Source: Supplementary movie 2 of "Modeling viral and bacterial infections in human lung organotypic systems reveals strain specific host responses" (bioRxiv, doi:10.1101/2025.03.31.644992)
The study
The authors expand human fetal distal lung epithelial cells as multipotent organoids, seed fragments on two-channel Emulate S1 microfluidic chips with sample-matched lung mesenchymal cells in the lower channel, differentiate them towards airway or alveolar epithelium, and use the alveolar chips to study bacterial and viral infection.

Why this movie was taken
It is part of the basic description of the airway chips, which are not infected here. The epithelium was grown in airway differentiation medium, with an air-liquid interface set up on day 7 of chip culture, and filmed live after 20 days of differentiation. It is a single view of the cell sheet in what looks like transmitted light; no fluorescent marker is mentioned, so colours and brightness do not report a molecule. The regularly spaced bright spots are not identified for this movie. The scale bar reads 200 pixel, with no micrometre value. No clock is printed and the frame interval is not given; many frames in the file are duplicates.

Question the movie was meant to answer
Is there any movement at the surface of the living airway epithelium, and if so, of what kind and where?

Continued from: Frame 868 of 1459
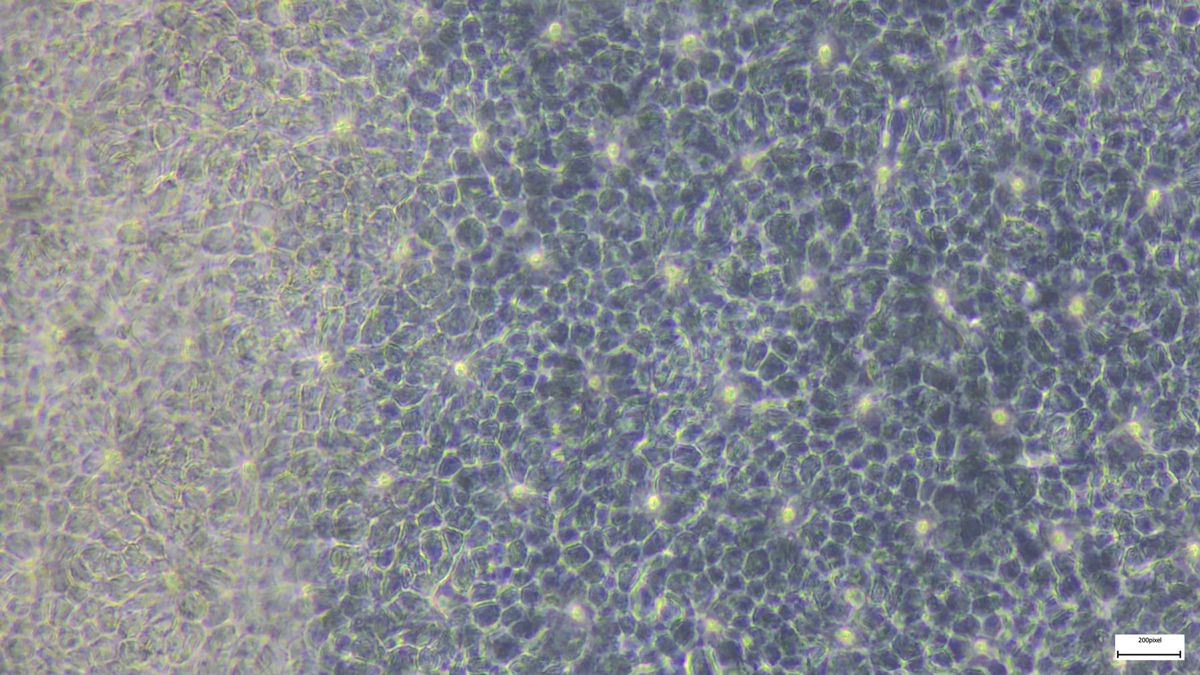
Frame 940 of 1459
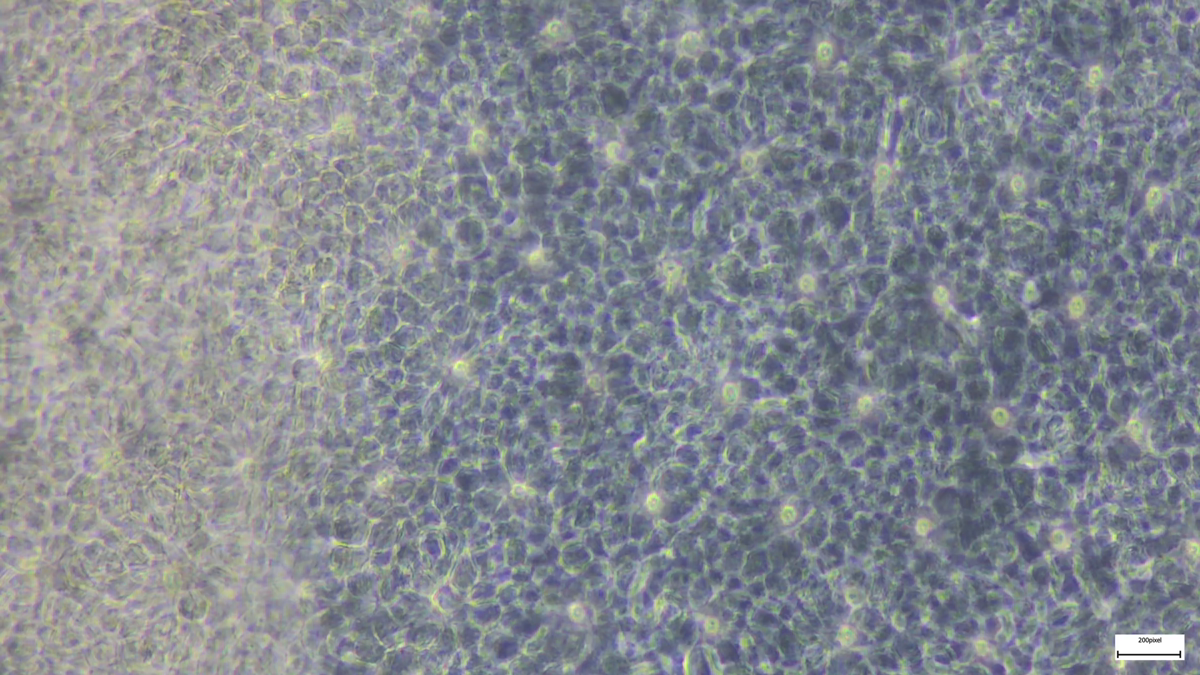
The active cells flicker without a break through most of this interval, each confined to its own outline while the polygonal borders, pores and neighbouring cells stay fixed, with no division, extrusion or gap. Their contrast with the still tissue is about eightfold, which makes this one of the clearest views of probable ciliary beating. Nothing is seen streaming from one patch to another, so there is local beating without visible transport of mucus.

Towards the end the focus shifts again. Many pores open into small rings, the crisp polygonal network softens, and small rounded outlines emerge where the paler region meets the darker one. The cells have not rounded up, because the change is shared across the sheet and their positions hold. More probably, this level cuts the same cells, or neighbours overlapping them, at a different height. The flicker is still present here, somewhat weaker, even though the cell borders are blurred.

The large round cell keeps its outline as its neighbours' borders blur, so it probably spans much of the sheet's depth. Its identity remains unknown.

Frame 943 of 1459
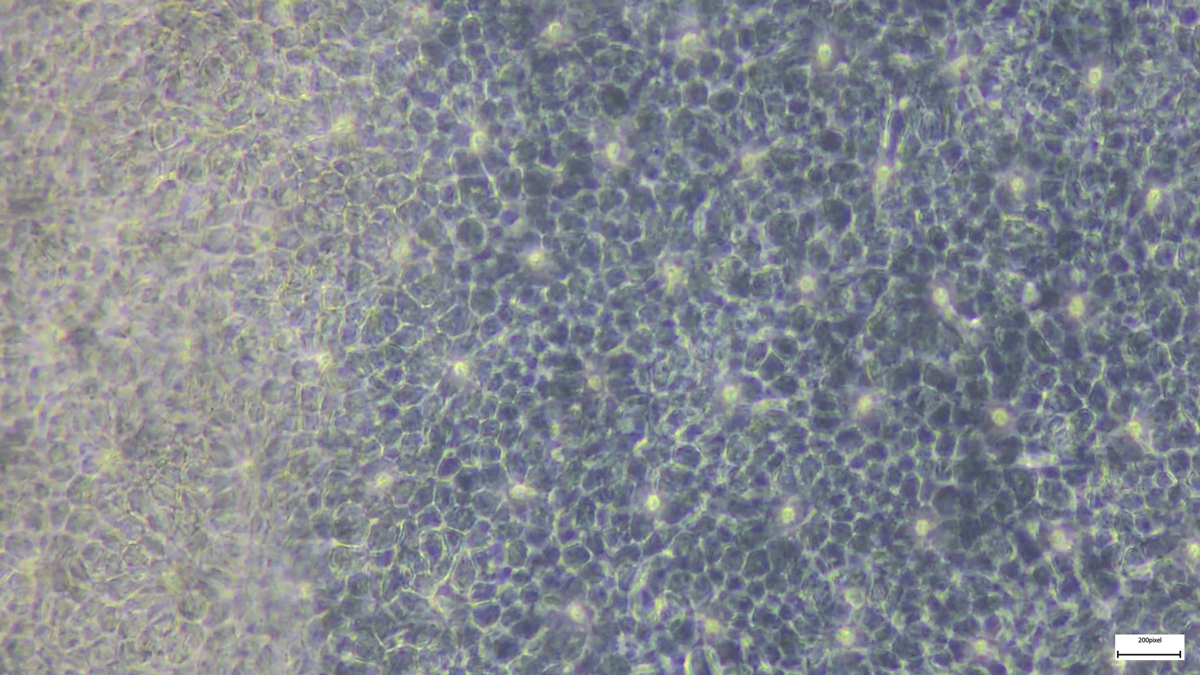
The epithelium is not remodelling. Within three frames its closed polygonal mosaic returns across most of the sheet while cells and pores stay in place, so the rounded look just before was another focal level through the same tissue, as suspected. The pores lose their crisp rings as the cell borders sharpen, again placing the two at different heights.

At this level many cells have fairly straight edges meeting at three-way corners, clearest in a small group near one pore below the granular patch. In other epithelia, adhesion and actomyosin tension at junctions produce this geometry, so the plane may cut near the junctional belt, though packed lateral walls could look the same.

The granular patch stays poorly outlined and its process keeps its length. The striated oval near another pore persists, slightly softer, but its change accompanies the sheet-wide refocusing and is not evidence of ciliary beating.

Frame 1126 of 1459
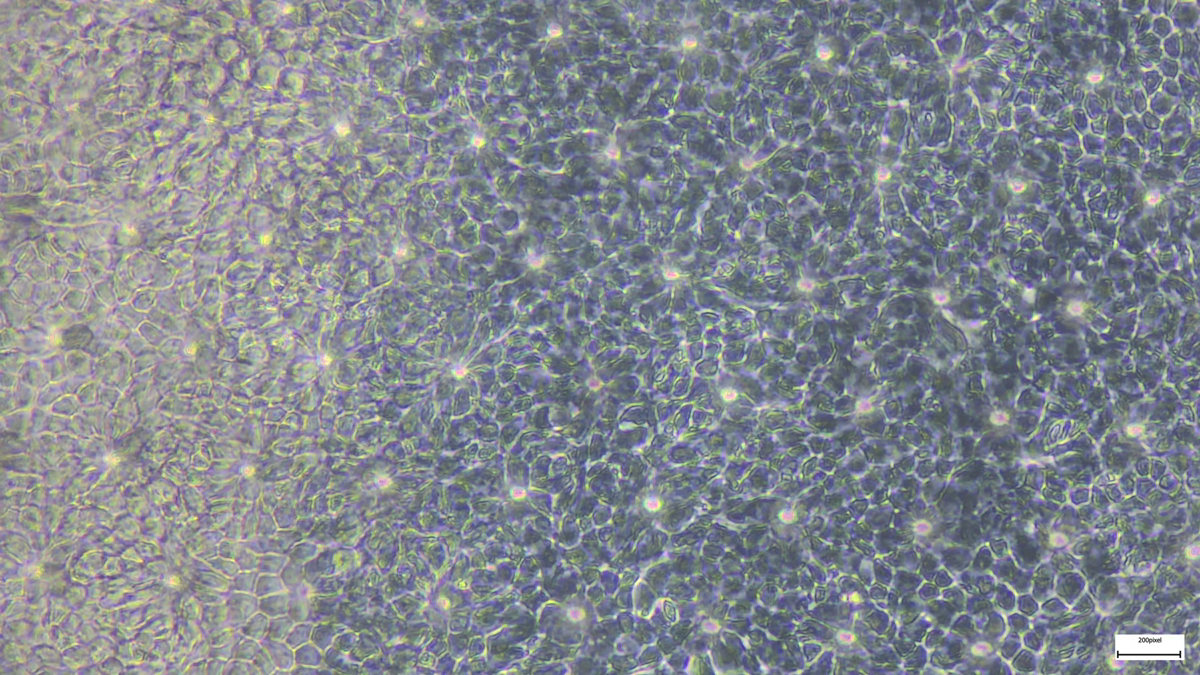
The active cells go on flickering at their fixed places through the long steady stretch, while the borders, neighbours and interiors of most other cells remain nearly unchanged. When the focus then drops to the sharp-pore level, the flicker fades to roughly a third of its strength, and around the granular patch it is lost. It keeps the same positions where it survives. The cells have probably not slowed; the view has left the cilia. This places the moving structures nearer the closed mosaic than the pores, as expected of an apical surface.

The late change is again depth. Crisp polygons in the middle of the sheet give way to tangled outlines and lines converging on pores, while closed polygons emerge in the paler region and at the far corners, with every pore in place. A flat, even layer should change together, so the epithelium probably undulates or varies in thickness, although a tilted chip or curved focal field could contribute.

The large round cell is now hard to trace, so it probably spans less of the sheet's depth than I suggested. The striated oval sharpens alongside the pore-associated lines while showing no comparable flicker. A wrinkled or lower-lying structure is therefore likelier than an apical ciliary tuft, but its identity remains open.

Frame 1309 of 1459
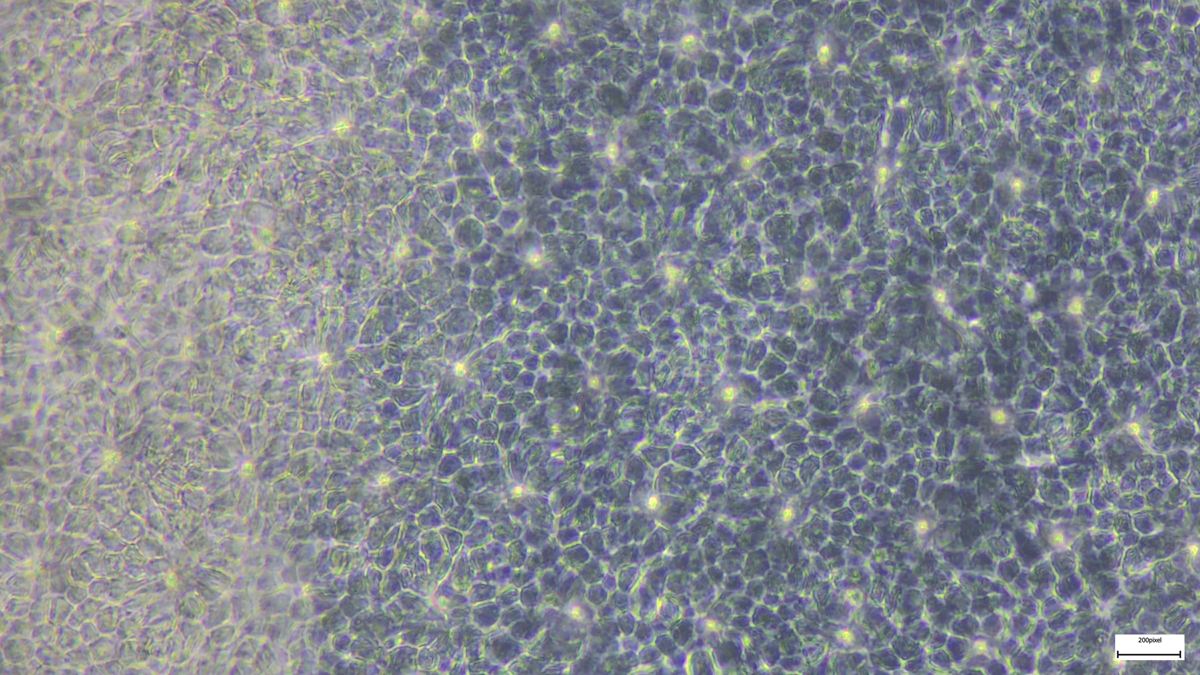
The flicker regains its full strength as the closed mosaic comes back into focus, in the same cells as before. Its weakening at the pore level was therefore a matter of view, and the probable ciliary beating continued or at least was not lost. Once the focus settles, the active cells flicker throughout a long, steady stretch while borders and pores hold still.

The epithelium does not rebuild its mosaic. Early in the interval, the tangled outlines across the middle of the sheet give way to small polygons joined at crisp borders, while the pores keep their places. In the paler region, the polygons seen last time soften as those in the middle sharpen. This reverses the previous trade-off and fits cell borders lying at different heights across an uneven or tilted sheet, not remodelling.

Most lines radiating from one mid-sheet pore fade, but one curved strand persists and runs along neighbouring cell borders. It may be a row of aligned cell edges rising through the layer, or a process wedged between cells. Large round cells also regain clear outlines without moving. The striated oval fades with the pore-level detail and stays still while the beating cells are at their clearest, which makes an apical ciliary tuft unlikely.

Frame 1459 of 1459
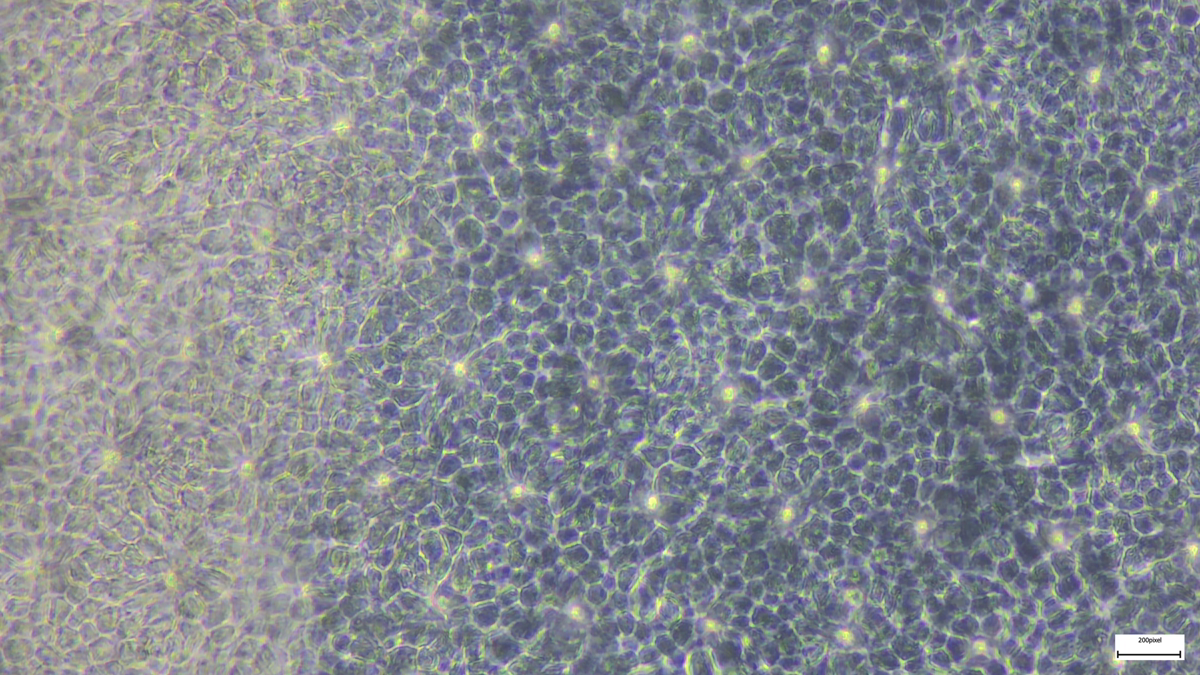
The epithelium ends the movie as a settled, closed sheet with a scattered minority of cells still beating, as far as this view can tell. With focus nearly constant, the flickering patches change about nine times as much as the quiet tissue around them, and every one persists through the interval. They remain about 2% of the view, concentrated in the middle and darker parts of the sheet and around the granular patch. The process beside that patch and at least two of the clearest large round cells do not flicker, so large size alone does not mark a beating cell.

Within an active cell the pattern is different at every look, so the motion is faster than these moments can follow, and a beat frequency or stroke direction cannot be given. Neighbouring patches show no common brightening and dimming, but sampling this sparse could not reveal a travelling wave in any case.

Surface movement is thus local and continuous, most likely the work of multiciliated cells. No object or mucus is seen moving between patches, and no cell migrates. In other airway tissue, beating slightly out of phase between neighbours is thought to help drive mucus (PMC11444503); whether these scattered cells could do so is not shown.

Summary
The airway epithelium is a living barrier: junctions bind its cells, with mesenchyme seeded across the membrane below. Within it, a scattered minority of cells flickers rapidly and continually at fixed places, most likely multiciliated cells driven by dynein. Individual cilia are not resolved and no marker identifies the cells.

The sheet was closed at frame 1 and stayed closed to frame 1459 (frame numbers only, as no times are given). Cells kept their neighbours, and no division, extrusion or gap appeared. About 40 patches flickered wherever the focus held. Cells and probable membrane pores shifted together slightly by frame 484, then strongly around frames 499–502, by about one pore spacing in all. The chip was therefore displaced, and the brief streaking was motion blur. The same cells then reappeared, and the same patches were flickering by frames 541–556.

Most other change was refocusing through a layered tissue. Closed cell outlines alternated with lines converging on pores, notably across frames 685–868, 940–943 and 1126–1309. Flicker was strong with the closed mosaic in focus and fell to roughly a third at the sharp-pore level near frames 1114–1138, which places its source nearer the mosaic, probably at the apical surface.

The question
Yes, there is local surface movement. It is rapid, confined, persistent flicker in about 40 patches covering about 2% of the view, against still borders and pores. In the steadiest stretch (frames 1309–1459) the active patches change about nine times as much as quiet tissue. This is the behaviour expected of beating cilia.

The activity is patchy. Clusters lie in the middle and darker parts of the sheet, and a string of small spots runs around the granular patch. The palest region shows very little, though its poorer contrast could hide some. The patches travelled with the tissue when the chip moved, so they belong to particular cells and are not drifting debris.

Only during the chip's motion and strong refocusing could flicker not be tested. Beat frequency, stroke direction and coordination between cells cannot be given from this sampling. No mucus transport or cell migration is evident.

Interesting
1. The beating cells are few and unevenly placed. Differentiation may be incomplete by day 20, or local signals may favour some regions; poor visibility may also hide some cells. The patchiness is clear in the darker tissue, its cause speculative. Filming at later days, then staining the same field for acetylated tubulin and FOXJ1, with tracer beads for flow, would show whether coverage grows and transport begins.

2. Fine lines converge on many probable pores, and a curved strand from one runs along cell borders at frame 1459. Mesenchymal processes may pass through pores, or basal edges and matrix may anchor there. The association is fairly certain, its cause speculative. Confocal stacks with vimentin, PDGFRA, KRT5 and laminin could separate these, as could chips without mesenchyme.

3. Some distinctive cells do not beat. At least two large round cells and the striated oval stay still while nearby patches flicker. The round cells could be secretory, or rounded for division or loss; the oval more likely reflects wrinkling or a lower-lying structure. Their stillness is fairly certain, their identity unknown. Staining for MUC5AC, SCGB1A1 and phospho-histone H3, with high-speed apical imaging of the same field, would test this.

